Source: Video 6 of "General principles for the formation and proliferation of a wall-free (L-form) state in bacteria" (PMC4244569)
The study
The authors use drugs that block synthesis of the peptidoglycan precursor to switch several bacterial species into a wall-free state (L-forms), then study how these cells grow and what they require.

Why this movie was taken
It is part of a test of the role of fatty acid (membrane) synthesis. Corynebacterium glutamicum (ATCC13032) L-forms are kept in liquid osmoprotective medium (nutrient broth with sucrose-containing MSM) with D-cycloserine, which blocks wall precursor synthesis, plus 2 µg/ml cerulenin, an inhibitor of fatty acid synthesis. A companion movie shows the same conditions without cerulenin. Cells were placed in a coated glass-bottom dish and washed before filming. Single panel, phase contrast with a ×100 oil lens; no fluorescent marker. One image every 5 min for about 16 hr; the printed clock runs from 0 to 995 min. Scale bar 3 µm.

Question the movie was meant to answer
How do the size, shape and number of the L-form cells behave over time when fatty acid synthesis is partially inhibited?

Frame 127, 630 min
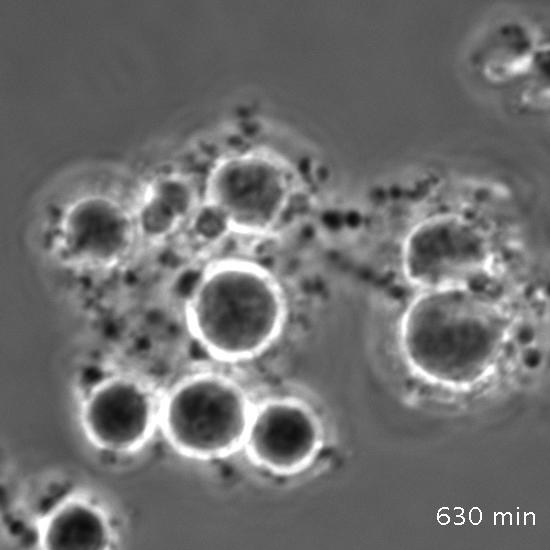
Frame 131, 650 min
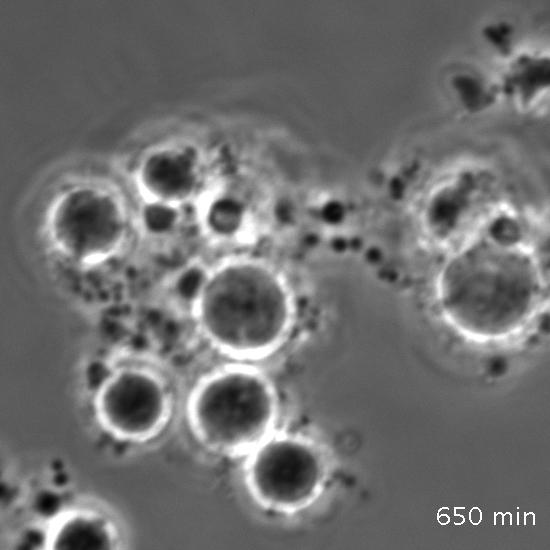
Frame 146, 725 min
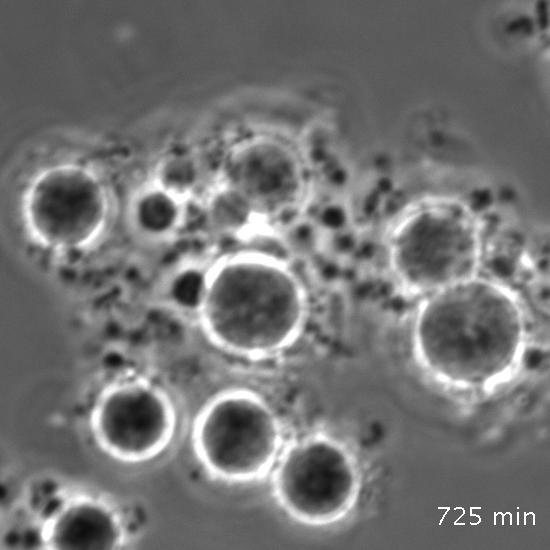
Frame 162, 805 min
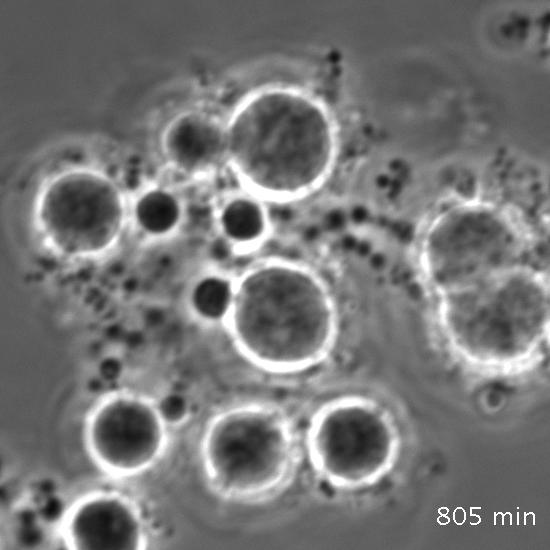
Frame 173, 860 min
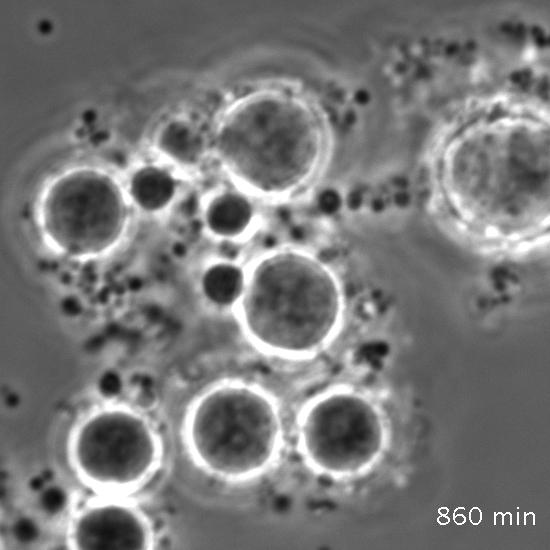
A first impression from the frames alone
A small body and a large sphere gain similar diameter in the same intervals, so their relative growth rates differ greatly. Seen: by the notes' measurements, the flank body goes from about 1.4 µm (630 min) to 2.5 (about 800) and 3.0 (995), while the reference sphere goes from about 5.3 to 6.2 to 6.7. They gain roughly 1 µm each in the first interval and 0.5 µm each in the second. Over the whole movie the sphere's diameter also rises closer to linearly than exponentially. Inference: volume gain scales roughly with surface area rather than with cytoplasm content. That fits growth set by membrane-located uptake or by membrane supply per unit area under cerulenin. It would favour small progeny in volume-doubling time and make large spheres progressively slower. The background does not describe this size dependence. Caveat: the small body may have been partly hidden early, which would inflate its growth.

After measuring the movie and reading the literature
Small wall-free cells may enlarge proportionally faster
In one cluster of wall-less bacteria treated with a fat-synthesis blocker, three small balls and six large ones widened by roughly similar amounts per hour, so the small ones seemed to gain relatively more volume, but one way of measuring did not show this.

Two limits come first. No cerulenin-free movie can test this: in Videos 1, 2 and 5 the cells deform, divide or leave view (0 of 3). And one of the sizing methods goes against the claim. With a fixed grey threshold, after 755 min the small bodies are faster in only 1 of 6 measurable pairs, and mask axes give them about 0.11-0.13 per hour, like the large spheres.

When fatty acid synthesis is partly blocked, C. glutamicum L-forms stop budding and become balls that enlarge. The first reader saw a small body and a neighbouring large sphere gain similar diameter. The pair broadly does so: from 640 to 800 to 985 min the sphere measures 5.45, 6.04 and 6.67 µm and the small body 2.00, 2.50 and 3.01 µm. The gains are 0.5-0.6 µm in each interval, not 1 then 0.5. The quoted 1.4 µm start is wrong because the body was then a lens of about 1.9 by 1.2 µm pressed against the sphere. Its long axis alone grows at 0.148 per hour, within the large-sphere range.

By edge fitting the contrast extends to nine bodies in this one cluster. Three small ones grow at 0.20-0.26 per hour in volume and six large ones at 0.10-0.18; small is faster in 18 of 18 pairs, separated in 17, though the pairs share bodies. After 755 min it is still 18 of 18, 16 separated; a half-height edge gives the same and the sharpest frames 17 of 18. The exponent of radial rate against diameter is 0.31 [0.06, 0.58], below the 1 of common exponential growth. But there is no reliable trend within the large spheres, and after 820 min the effect is not significant.

Seen, then, is a contrast between a small and a large group in one movie, dependent on how the edge is defined. The cause is untested. Uptake limited by surface would fit roughly; membrane supply per unit area would not, since it makes growth exponential at every size. Age, position, focus and swelling remain open.

The source says only that cells keep growing, stay round and do not divide; Figure 5E shows end-point stills and its supplement E. coli plates. Non-exponential growth is known in walled C. glutamicum. Leukaemia cells, however, keep constant growth per mass over a hundredfold size range, so a surface limit cannot be assumed. What is left as new is a tentative size contrast in L-forms; 3D sizing of isolated spheres would decide.

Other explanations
1. Measurement of small dark bodies (shape, contact, focus, threshold). For: F squeezed before about 750 min; S1 and S2 masks also start elongated; fixed-threshold negative; S1 seems to fall 2.97 to 2.77 µm as its halo changes. Against: edge and half-height fits after 755 min still give 18 of 18. About 35% that it explains most of the contrast.

2. Age or lineage: small bodies may be younger, with an intrinsically higher rate or less accumulated drug effect. Lineage not traced. About 25%.

3. Position: the three small ones and R are inner, other large ones outer; inner bodies share 0.18-0.22 µm/h. Against: R is large and inner and has the lowest relative rate (0.10 per h). About 20%.

4. Swelling or vacuoles rather than biosynthetic growth: phase contrast gives diameter only. Not tested.

5. One common exponential rate for all: edge data disfavour it (b=1 outside the interval; F would end at 2.45, seen 3.01), but the fixed-threshold data would allow it (b 0.73-1.77, few bodies). About 15%.

These overlap and need not sum to one.

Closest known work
Nearest opened: PMC4244569 (source, passages): same cells and movie, enlarging without dividing. Left as new: only the comparison of enlargement rate between small and large bodies.

PMC8594916 (opened by passages): walled C. glutamicum grows asymptotically linearly, limited by polar wall assembly. Same species, non-exponential; but rods, and that mechanism cannot apply unchanged to wall-free spheres.

PMC9437589 (opened by passages): cerulenin-treated walled B. subtilis keeps expanding surface at a reduced rate for at least 40 min and density rises; 100 µg/ml, no size comparison.

PMC6946640, PMC7590531 (opened by passages): E. faecalis protoplasts enlarge over days without dividing; size 'seemed to constantly increase'. Population snapshots, not individuals by size.

PMC7355023 (opened by passages): reviews transport-limit explanations for slower growth of large cells, but finds growth per mass constant over a 100-fold mass range in leukaemia cells. This is a counter-example to the surface-limit idea and corrects what I drew from its abstract before.

PMC4510147, PMC5390494 (opened by passages): L-form proliferation and oxidative damage; no size-dependent enlargement in the passages seen.

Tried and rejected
Tests needed: (1) effect after the small body rounds up: run, holds by edge fit (18 of 18), fails by fixed threshold (1 of 6). (2) second edge definition: run, holds. (3) sharp frames only: run, 17 of 18. (4) trend within large spheres: run, not reliable. (5) late window: run, not significant. (6) cerulenin-free control: cannot be run in Videos 1, 2 or 5. (7) 3D size, dry mass, membrane: cannot be run. Checks.

First tracker drifted and was replaced. B2 and B3 merge onto one body before about 620 min: excluded. S1 after 930 and T before 780 min excluded; BL too few points. Constant edge bias of +/-0.4 µm leaves b at 0.28-0.35. R's own curve could not choose a growth law. Withdrawn from my first draft: 55% and 25% probabilities, and the leukaemia paper as support. Searches 12-15, 21, 22, 26 found no direct report.

